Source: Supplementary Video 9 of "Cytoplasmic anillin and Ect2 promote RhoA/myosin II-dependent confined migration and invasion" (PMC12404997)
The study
The authors follow the scaffolding protein anillin, best known from cell division, in human cancer cells moving through narrow channels, gels and living tissue.

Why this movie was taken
It is part of the work in living animals. HT-1080 human fibrosarcoma cells stably expressing GFP-anillin and NLS-mCherry were implanted in the deep dermis of nude mice and imaged by multiphoton microscopy through a dorsal skin-fold window. The cells are confined and lie near the tumour edge. The same field is shown twice. Top: GFP-anillin (GFP-ANLN), purple heat map, dark is low and pale yellow is high. Bottom: NLS-mCherry, a nuclear marker that can leak into the cytoplasm if the nuclear envelope ruptures, rainbow scale, blue is low and red to white is high. The authors added purple arrowheads to the top panel. The methods give one image per 20 min; the printed clock runs from 00:00 to 04:20, apparently hours:minutes. Scale bar 20 µm.

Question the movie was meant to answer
Where is anillin in confined tumour cells in living tissue over time, and does the nuclear marker stay in the nucleus?

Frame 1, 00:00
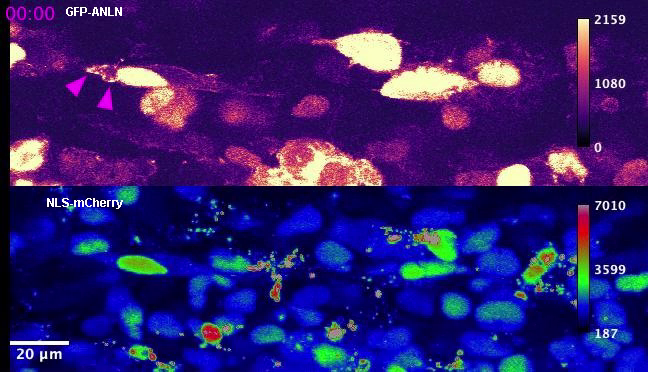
Anillin links RhoA, actin, myosin and septins, and is best known for organising the contractile ring during cytokinesis. In interphase, most of it is normally held in the nucleus by import, away from the cortex. These fibrosarcoma cells are squeezed among neighbours and matrix in the deep dermis, and the experiment asks whether some anillin works at the cortex of such non-dividing cells, where it could support contractility. NLS-mCherry is the control: a ruptured nuclear envelope would spill it into the cytoplasm, giving anillin a trivial way out.

The marked cell is already polarised. Its spindle-shaped nucleus holds most of the GFP-anillin, saturating the scale, yet a second pool outlines a small, irregular, bleb-like protrusion at one end. At the opposite end the cell body tapers into a long, faintly outlined process. NLS-mCherry fills the same nucleus with a sharp border and is only faint around it, with no matching signal in the protrusion, so gross rupture is unlikely, though a small or resealed leak cannot be excluded. The single intact nucleus argues against mitosis. Whether the anillin-rich end is front or rear needs movement to tell. Expression varies widely between cells, and the intense mCherry-channel specks are probably debris or autofluorescent material rather than nuclei.

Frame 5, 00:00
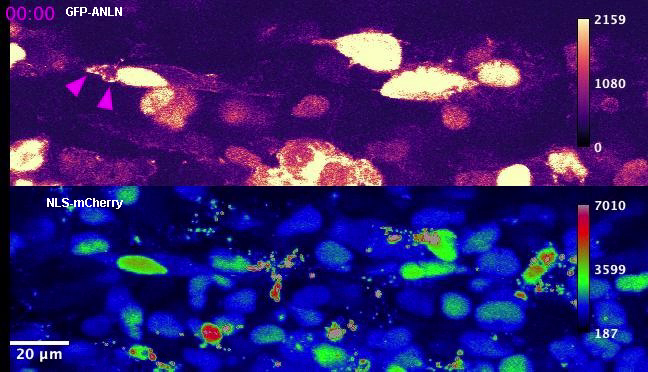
No biological time has passed: the clock still reads 00:00 and the marked cell, its neighbours and both reporters are unchanged, so this is the opening time point held on screen. The unchanged anillin-rich protrusion therefore cannot be read as a stable cortical pool, nor the unchanged NLS-mCherry as evidence that the nuclear envelope stays intact over time.

The next true time point will be a real test. With about 20 min between images, a single bleb, which in other cells typically expands and retracts within a minute or two, would come and go unseen. Anillin still at the same end after that gap would point to a zone of the cortex that keeps recruiting it, probably through RhoA and actomyosin, rather than to one long-lived bleb.

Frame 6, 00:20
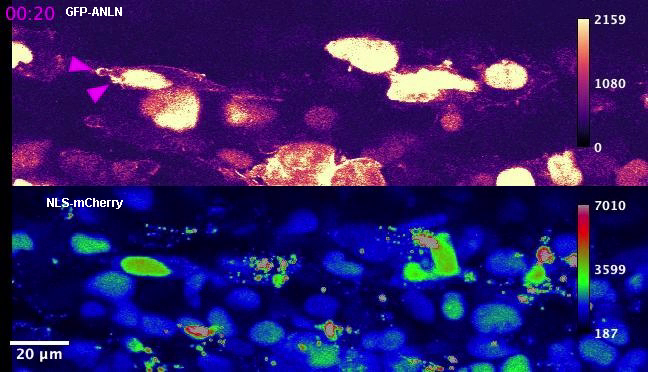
The marked cell still recruits anillin to the cortex at the same end after a true 20 min, so this looks like a cortical zone that is maintained or repeatedly rebuilt rather than one short-lived bleb. The zone itself has remodelled: the irregular protrusion is more compact, and its tip lies about 1.5 µm closer to the nucleus, from roughly 10.5 to 9 µm away, after allowing for a shift of about 1 µm that nucleus and tip share with nearby tissue. Anillin could be helping actomyosin pull this end in, as in a retracting rear, but one small retraction does not establish migration direction. GFP-anillin also traces the cell margin beside the nucleus and into the opposite process, so the cortical pool is enriched at one end rather than exclusive to it.

NLS-mCherry stays sharply nuclear with no clear cytoplasmic rise, which argues against a sustained rupture, though a brief leak could be missed. Nuclear GFP-anillin looks slightly less saturated, but neighbouring nuclei changed brightness too, so a focus shift could explain this and export cannot be inferred.

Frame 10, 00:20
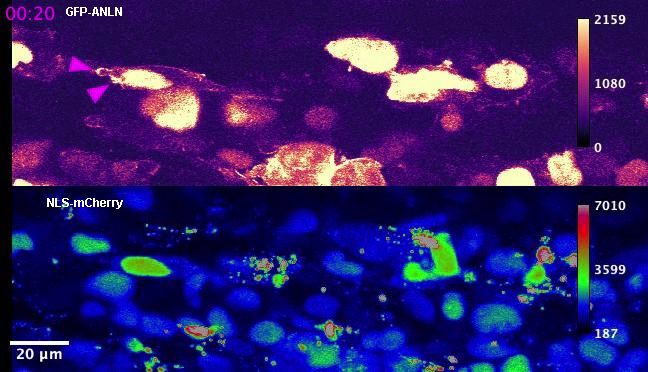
The marked cell has had no further time to act: the clock is still at 00:20, and its anillin-outlined end, nucleus and opposite process are unchanged, so this is the same time point held on screen. Persistence of cortical anillin and nuclear retention of NLS-mCherry therefore still rest on a single 20 min interval.

The next true time point can help separate two readings of the shortened end. If the anillin-rich cortex keeps drawing in and the nucleus then moves away from it, toward the long process, anillin would be marking a contractile rear. If that end re-extends while the nucleus stays put, repeated protrusion and retraction, probably blebbing against the surrounding tissue, would fit better. Neither has been seen yet.

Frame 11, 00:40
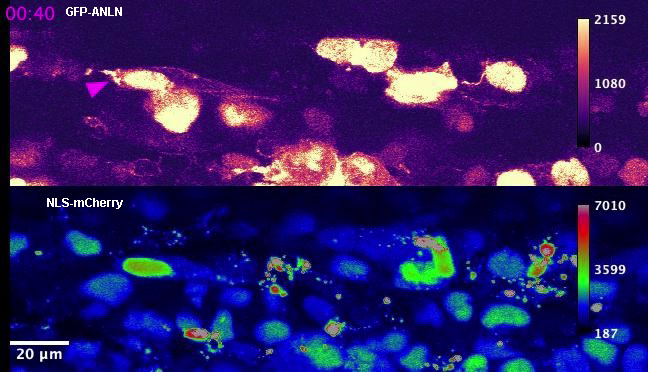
The marked cell still concentrates anillin at the same end, now across two true 20 min intervals, so a maintained or repeatedly rebuilt cortical zone looks more likely. That zone has narrowed from an irregular bleb-like outline into a brighter tapered tip against the nucleus, with a small anillin-positive spot about 5 µm beyond it. The spot could be a retraction-fibre remnant or a thin tether leaving the focal plane. The shape fits a contracting rear, but the nucleus has advanced by 1–2 µm at most, comparable to tissue drift, so direction remains unproven. The opposite process keeps its faint anillin outline.

NLS-mCherry remains sharply nuclear, so cortical anillin persists without evidence of sustained envelope rupture.

Farther along the tissue, a strongly expressing cell has pulled its end back from a neighbour, and a thin, curved anillin-positive thread now spans part of the gap. It is probably a retraction fibre or stretched contact; a cytokinetic bridge is possible, but no preceding division was seen.

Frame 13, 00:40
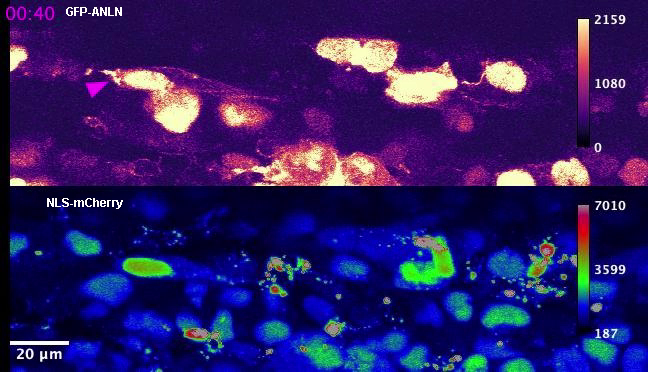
The marked cell has had no further time to act: the clock still reads 00:40, and its tapered anillin-rich tip, the spot beyond it, its nucleus and the opposite process are all unchanged. This adds nothing to the evidence for a maintained cortical zone or an intact envelope, and the thread between the neighbouring cells cannot yet be called stable.

The neighbours do show where the rupture control is informative. The marked cell carries strong NLS-mCherry, so a sizeable leak should show in its cytoplasm. The rounded, anillin-filled body pressed against it is probably the nucleus of an adjacent cell, since interphase anillin is mostly nuclear, yet NLS-mCherry at the matching position is near background. That cell may express little of the second reporter, or its nucleus may lie partly out of the focal plane; either way a leak there could be missed.

At the next true time point, loss of the distal spot while the tip stays bright would fit a retraction remnant detaching; reconnection would favour a tether that had left the focal plane.

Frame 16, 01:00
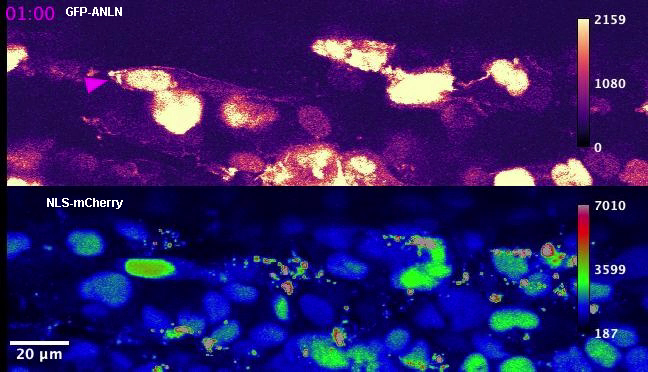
The marked cell keeps anillin at the same end over a third interval, as a compact bright tip against the nucleus, strengthening the case for a maintained cortical zone. The spot beyond it has dimmed without reconnecting, which leans toward a retraction remnant, though loss of focus remains possible. Anillin also traces a more continuous line from the tip, past the nucleus and into the opposite process, so this end is a local enrichment within a wider cortical pool. The nucleus shifts only about 1 µm, as do some neighbours, so there is still no clear migration.

NLS-mCherry stays sharply bounded and bright, with no new cytoplasmic rise, so sustained nuclear leakage is an unlikely source of this cortical anillin.

Farther along, the gap between the two strongly expressing cells has widened by about 2–3 µm, and the anillin-positive thread is straighter and appears to join both. It is probably a tether or retraction fibre drawn taut as they separate; its origin remains unknown.

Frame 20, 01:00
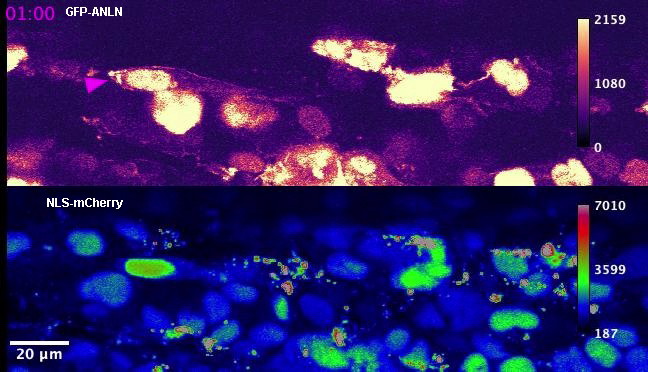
The marked cell has had no further time to act: the clock still reads 01:00, and its anillin-rich tip, nucleus and opposite process are unchanged. Persistence of the cortical zone still rests on three true intervals, and the taut thread between the neighbouring cells has not been tested further.

The marked cell does have a faint NLS-mCherry haze in its cytoplasm, mainly on the side of the long process, far weaker than the sharply bounded nucleus. It is probably newly made reporter awaiting import or out-of-focus signal; a small leak cannot be excluded from one time point. The haze does not mirror the anillin pattern, since the bright tip has no matching NLS-mCherry, so the tip enrichment needs local cortical binding whatever the source of the protein.

At the next true time point, a rising haze with a dimming nucleus would suggest a leak, while a steady haze would favour a baseline cytoplasmic pool.

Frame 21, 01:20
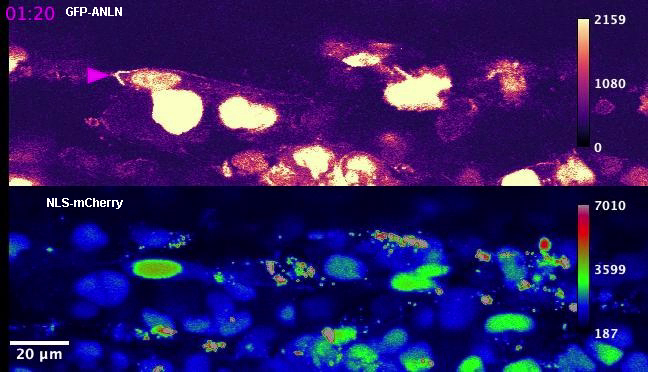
The marked cell now shows its first sign of movement toward the long process. Its nucleus has shifted about 2.5–3 µm that way while the anillin-bright neighbour pressed against it stays put, and its anillin-rich tip has followed by about 1 µm. This favours a contractile rear pushing or pulling the nucleus forward, but it is one small step in moving tissue. The tip has opened from a compact spot into a thin hook outlining the cell's end, set apart from the nucleus, which places this anillin at the cortex. The process keeps its faint outline.

Nuclear GFP-anillin has dimmed while NLS-mCherry remains similarly bright and sharply bounded. Anillin leaving the nucleus without rupture is possible, but several neighbours changed GFP brightness in both directions, so a focus shift may contribute. The cytoplasmic NLS-mCherry haze has not clearly risen, favouring a baseline pool.

Farther along, the anillin thread no longer spans the gap: a short stub stays attached to the cell beyond, which is itself dimmer, so the tether may have broken and recoiled or partly left focus.

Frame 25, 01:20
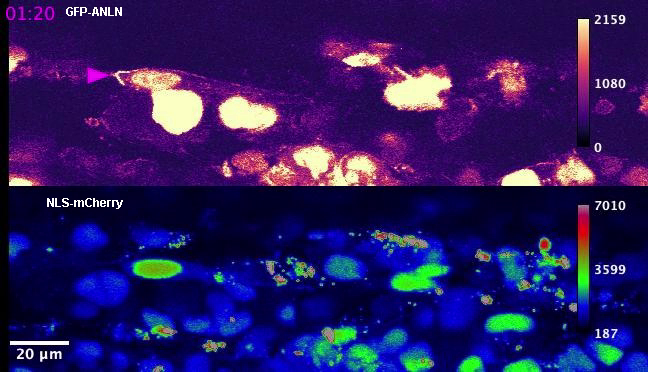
The marked cell has had no further time to act: the clock still reads 01:20, and its anillin-rich hook, nucleus and long process are unchanged. The small shift of the nucleus toward the process therefore still rests on one interval, and neither the hook nor the dimmer nuclear GFP-anillin can yet be called lasting.

This time point does sharpen the case for cortical binding. Anillin in the hook is now brighter than in the cell's own nucleus, whereas NLS-mCherry there is close to background. Protein that simply leaked out would dilute into the cytoplasm, so the hook probably holds anillin by binding, perhaps to active RhoA, actomyosin or membrane lipids.

At the next true time point, a contractile rear predicts that hook and nucleus both advance again relative to the rounded neighbour. A nucleus that slips back would suggest tissue movement or a passive shift within the cell.

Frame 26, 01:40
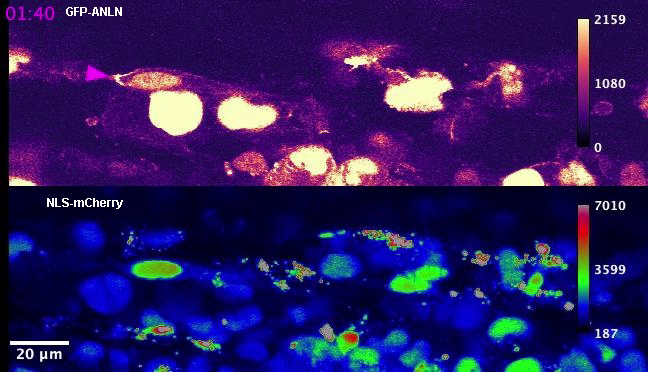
The marked cell keeps anillin at the same end for a fifth interval, but its nucleus has not advanced. The nucleus holds its place to within about 1 µm, so the previous step toward the long process was not sustained. That weakens the contractile-rear reading, although a pause between contractions remains possible. The thin hook has drawn together into a brighter, pointed tip whose arms still reach the nuclear end, so this cortex has opened and then partly tightened, with anillin probably concentrating as membrane and actomyosin gather.

NLS-mCherry stays bright and sharply bounded, without a rise in the haze or signal at the tip. This again argues against a sustained leak. Nuclear GFP-anillin dims further while NLS-mCherry does not.

Cortical anillin is not unique to this cell: a strongly expressing cell deeper in the tumour now shows a clearer beaded rim outside its nucleus, which could be real remodelling or structure entering focus. The distant cell again extends a longer, curved anillin-positive arm along the path of the earlier thread, so that tether may have only left the focal plane, or the cell may have re-extended a process.

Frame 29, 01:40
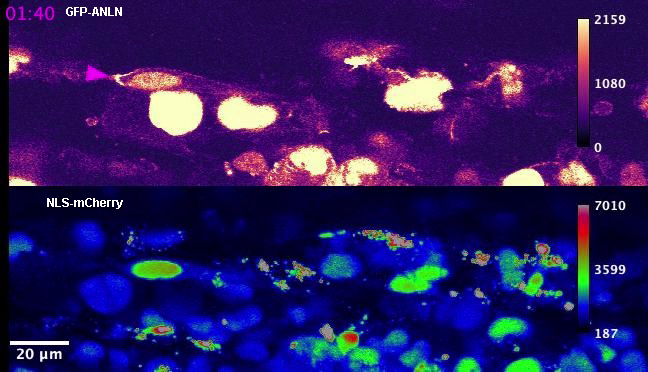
The marked cell has had no further time to act: the clock still reads 01:40, and its pointed anillin-rich tip, nucleus and long process are unchanged. The cortical zone therefore still rests on five true intervals, and its opening and tightening on one clear instance of each.

The held time point does show the state of the nucleus under confinement. Its NLS-mCherry outline is a smooth, elongated ellipse, with no visible herniation at the end facing the anillin-rich tip. In other confined cells, such herniations often precede envelope rupture, so this adds to the case against a leak, although a small one could lie below resolution or outside the focal plane.

At the next true time point, a reopened hook with a stationary nucleus would favour local remodelling of the cortex. A tight tip with renewed nuclear advance would revive the contractile-rear reading.

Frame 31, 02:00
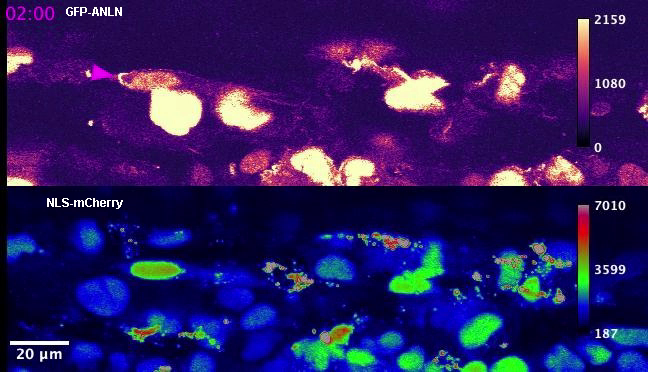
The marked cell has remodelled its anillin-rich end again without advancing. The pointed tip has drawn in by about 2 µm and become a blunt, bright hook outlining the cell's end just beyond the nucleus, while the back of the nucleus holds its position. This second hook favours local cortical reshaping, probably by actomyosin tension, over a contractile rear that steadily drives the nucleus. The nucleus looks slightly more tapered toward the long process, perhaps from confinement or pulling, but any lengthening is 1 µm or less.

NLS-mCherry remains bright and sharply bounded and does not mark the hook, so cortical anillin has now persisted over six true intervals without evidence of sustained rupture.

Deeper in the tumour, nuclei have slid by several micrometres or been replaced by others, and many changed sharpness, so tissue movement and a focus shift are likely. The thicker anillin-positive strand between a strongly expressing cell and its neighbour, and the lost arched thread between two deeper cells, may therefore not be true growth or breakage.

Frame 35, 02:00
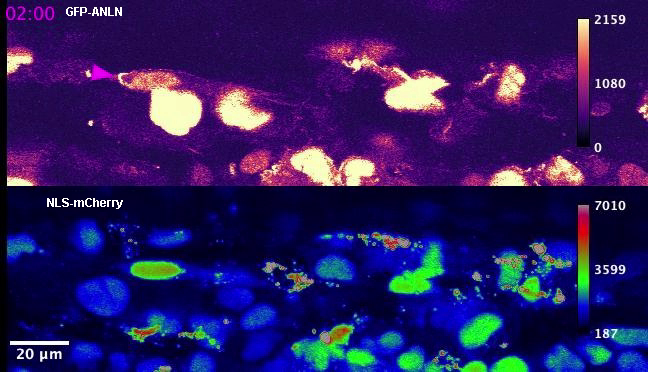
The marked cell has had no further time to act: the clock still reads 02:00, and its anillin-rich hook, nucleus and long process are unchanged. Persistence of the cortical zone, and of nuclear NLS-mCherry, still rests on six true intervals, and the slight tapering of the nucleus is untested.

Comparing the two reporters does refine where the hook sits. It lies roughly 4 µm beyond the sharp NLS-mCherry edge, so it outlines the cell's end around a small pocket of cytoplasm and is unlikely to be anillin on the nuclear envelope. The edge of the nuclear GFP-anillin falls at almost the same place as the NLS-mCherry edge, so an offset between channels does not explain the pocket.

At the next true time point, the pocket closing again with the nucleus in place would support local contraction of this cortex; a pocket that enlarges would favour renewed protrusion or nuclear movement away.

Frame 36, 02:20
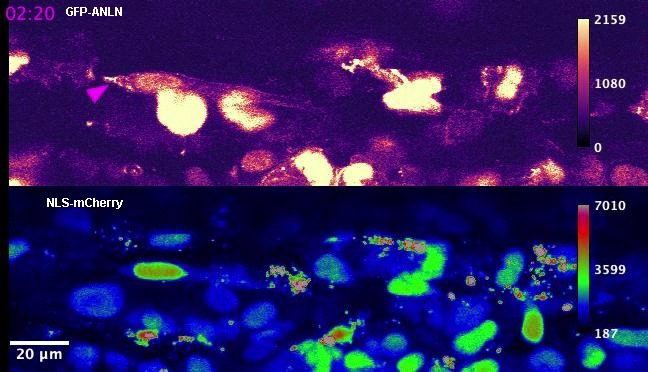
The marked cell has drawn its anillin-rich end out again: the blunt hook has become a thin, beaded, tapering tip that reaches about 9–10 µm beyond the NLS-mCherry edge, up from roughly 4 µm. The nucleus shifted only about 1 µm, no more than its neighbours, so most of this change is at the tip itself. Renewed protrusion, or a tail held by adhesion to matrix and thinned by tension, would both fit; a narrow process entering focus is also possible. Steady rear contraction now looks less likely, and repeated local extension and tightening more so.

NLS-mCherry stays bright and sharply bounded and does not fill the extended tip, so its anillin still needs no sustained leak to explain it.

Farther along, a low-anillin cell's NLS-mCherry nucleus now appears about 12 µm deeper, tapering back toward the earlier position. This could be fast squeezing through tissue, but a different nucleus entering focus cannot be excluded.

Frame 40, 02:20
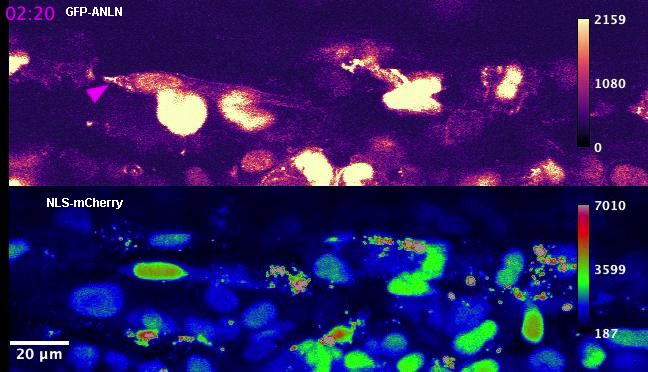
The marked cell has had no further time to act: the clock still reads 02:20, and its extended anillin-rich tip, nucleus and long process are unchanged. The extension therefore still rests on one interval, and cortical persistence on seven.

The held time point does refine the rupture control. A faint NLS-mCherry wedge reaches roughly 5 µm into the base of the tip, so the cytoplasmic haze now lies at both ends of the nucleus, although it stays somewhat stronger on the process side. It is far weaker than the nucleus and fades before the bright anillin beads, as expected for a thin baseline cytoplasmic pool, though a slow leak remains possible.

The nucleus also ends in a point about 2 µm long facing the long process. Confinement or cytoskeletal pulling probably draws it out, but a small herniation would look similar. At the next true time point, a growing point with rising haze there would favour herniation and leakage.

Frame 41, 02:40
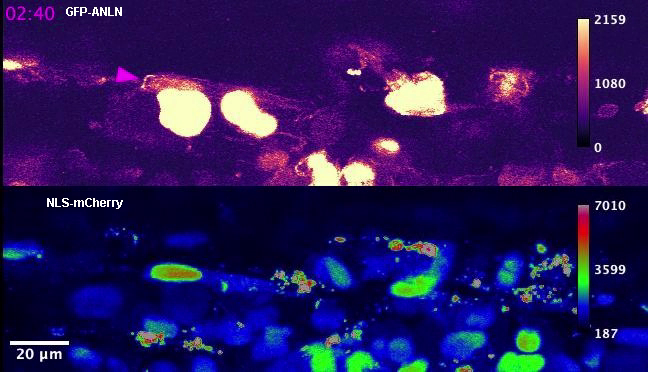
The marked cell makes its clearest move so far: its anillin-rich end shortens by about 12 µm while the nucleus advances about 6 µm toward the long process. The neighbour's rounded nucleus shifts about 1 µm the same way, so roughly 5 µm is the cell's own movement. The thin tip has given way to a short hook, now about 3 µm behind the nucleus. This fits a contractile rear: a stretched, adherent tail may have been released, with actomyosin tension pulling it in. Whether contraction pushed the nucleus or the front pulled it cannot be told, because the far end of the process is unresolved. The loss of the tip itself is less certain, because the arrowhead now covers much of its former path and other nuclei fade as the focal plane shifts, so a faint tail could remain.

NLS-mCherry stays bright and sharply bounded through this move. The pointed nuclear end has become rounded, without a clear cytoplasmic rise, so herniation with leakage now looks less likely.

Farther along, the thick anillin strand is largely gone, leaving an isolated bright spot; it may have broken or left focus.

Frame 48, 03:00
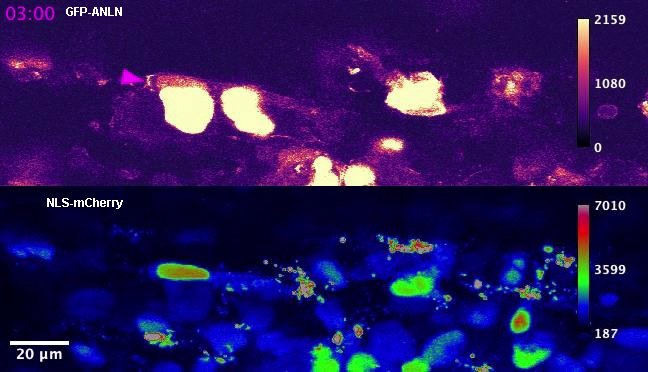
The marked cell keeps its new position but makes little further progress of its own. The nucleus advances about 2 µm toward the long process, against roughly 6 µm in the previous interval, and the anillin-rich hook follows by 1.5–2 µm. The rounded neighbour shifts about 1 µm the same way, so only about 1 µm is the cell's own movement. The hook is smaller and more compact but still about 3 µm behind the nucleus, so nucleus and rear hold together after the large step. Anillin retained there is compatible with a contractile rear, but so small an advance is weak support. Pulling from the unresolved front remains possible.

NLS-mCherry stays sharply bounded and no dimmer, without a clear cytoplasmic rise, so the larger step has left no sign of sustained rupture.

Farther along, a curved NLS-mCherry extension from a strongly anillin-expressing cell's nucleus has largely faded, leaving a compact body. Either the nucleus retracted a lobe or an overlapping nucleus left focus.

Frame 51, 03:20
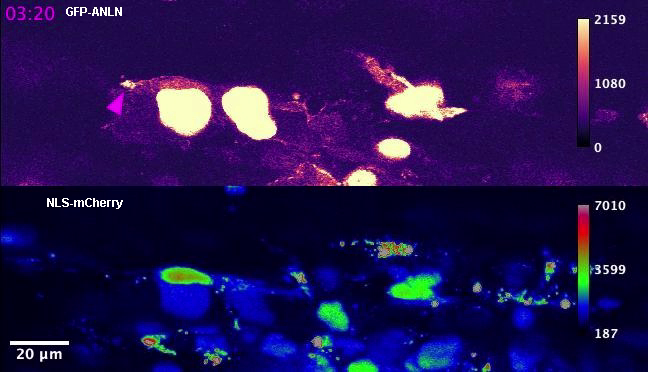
The marked cell has lengthened its anillin-rich end again. The compact hook has become a bright tip about 7–9 µm farther back, joined to the nuclear region by a faint anillin outline. The nucleus advances only about 1 µm, while the rounded neighbour shifts slightly the other way, so the gap behind the nucleus grows from roughly 3 to 11–13 µm. The rear may have re-protruded, or a still-attached tail may have come back into focus; many deeper cells fade at once. Repeated tail stretching and shortening, with anillin concentrated at its end, fits better than steady rear contraction.

The nucleus now tapers toward the long process, probably squeezed or pulled. NLS-mCherry dims somewhat but remains sharply bounded, without a clear cytoplasmic rise or signal at the tip, so a focus shift explains this better than rupture. In line with such a shift, dim NLS-mCherry now fills the rounded anillin-bright neighbour, confirming that this body is a nucleus.

Farther along, a strongly anillin-expressing cell shows a thick arm and an opposite spike, either new protrusions or processes entering focus.

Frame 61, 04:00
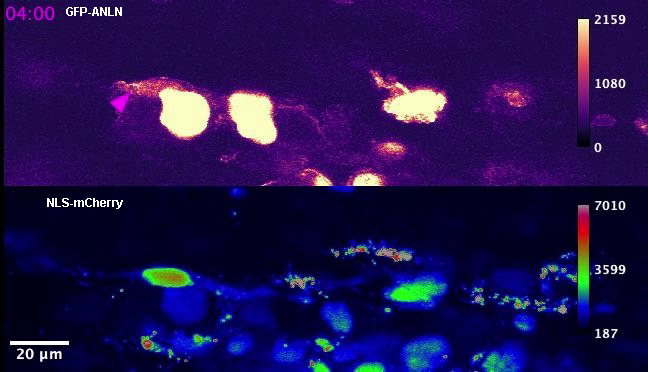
The marked cell has reversed. Its nucleus moves toward the anillin-rich end by nearly 6 µm between 03:20 and 04:00, undoing more than half of its advance since 02:20, while the rounded neighbour ends within 1 µm of where it began. Most of the cell's own movement comes after 03:40: up to then the neighbours shifted 1–2 µm the same way, then moved back while the marked nucleus kept going. The anillin-positive tip remains roughly in place or extends 1–2 µm, so the gap behind the nucleus shortens mainly because the nucleus moves. This argues against a fixed contractile rear; the end may pull the nucleus as a leading end, or the cell may oscillate between two anchored ends. Recoil of the long process is also possible.

GFP-anillin at the tip becomes more diffuse and frayed, perhaps as the cortex relaxes or leaves focus. The nucleus loses its lopsided taper, and NLS-mCherry stays bright and sharply bounded without a clear cytoplasmic rise, so reversing direction leaves no sign of sustained rupture.

Farther along, the strongly expressing cell loses its spike and its arm shortens and thins, probably retraction, though a nearby nucleus dimming suggests a focus shift.

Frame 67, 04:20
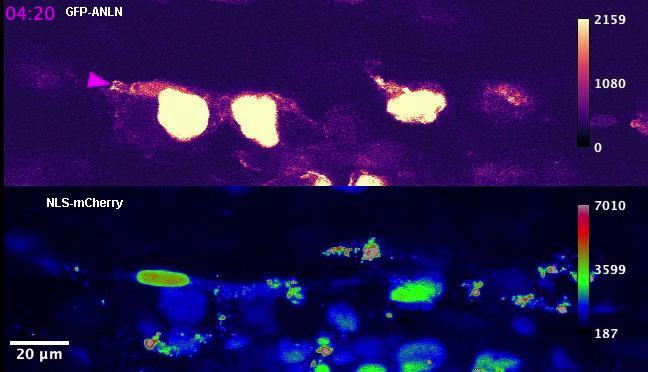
The marked cell is still moving toward its anillin-rich end, but more slowly. Its nucleus shifts about 1.5–2 µm that way, after nearly 6 µm over the two previous intervals, while the rounded neighbour moves less than 1 µm. The tip advances about 2 µm too, so nucleus and tip stay about 9 µm apart. Moving together fits an end that leads or pulls, though oscillation between two anchored ends remains possible. Anillin has regathered from the frayed tip into a compact, bright cluster at its extremity, so any cortical relaxation at 04:00 did not last.

The nucleus has become a slightly longer, slimmer rod, probably squeezed sideways by surrounding tissue, although rotation or focus could contribute. NLS-mCherry remains bright and sharply bounded, without a cytoplasmic rise or matching signal at the tip.

Over the 4 h 20 min, this cell retained or rebuilt cortical anillin at one end through reversals in nuclear movement, without visible division or evidence of sustained envelope rupture. Brief leaks between images cannot be excluded.

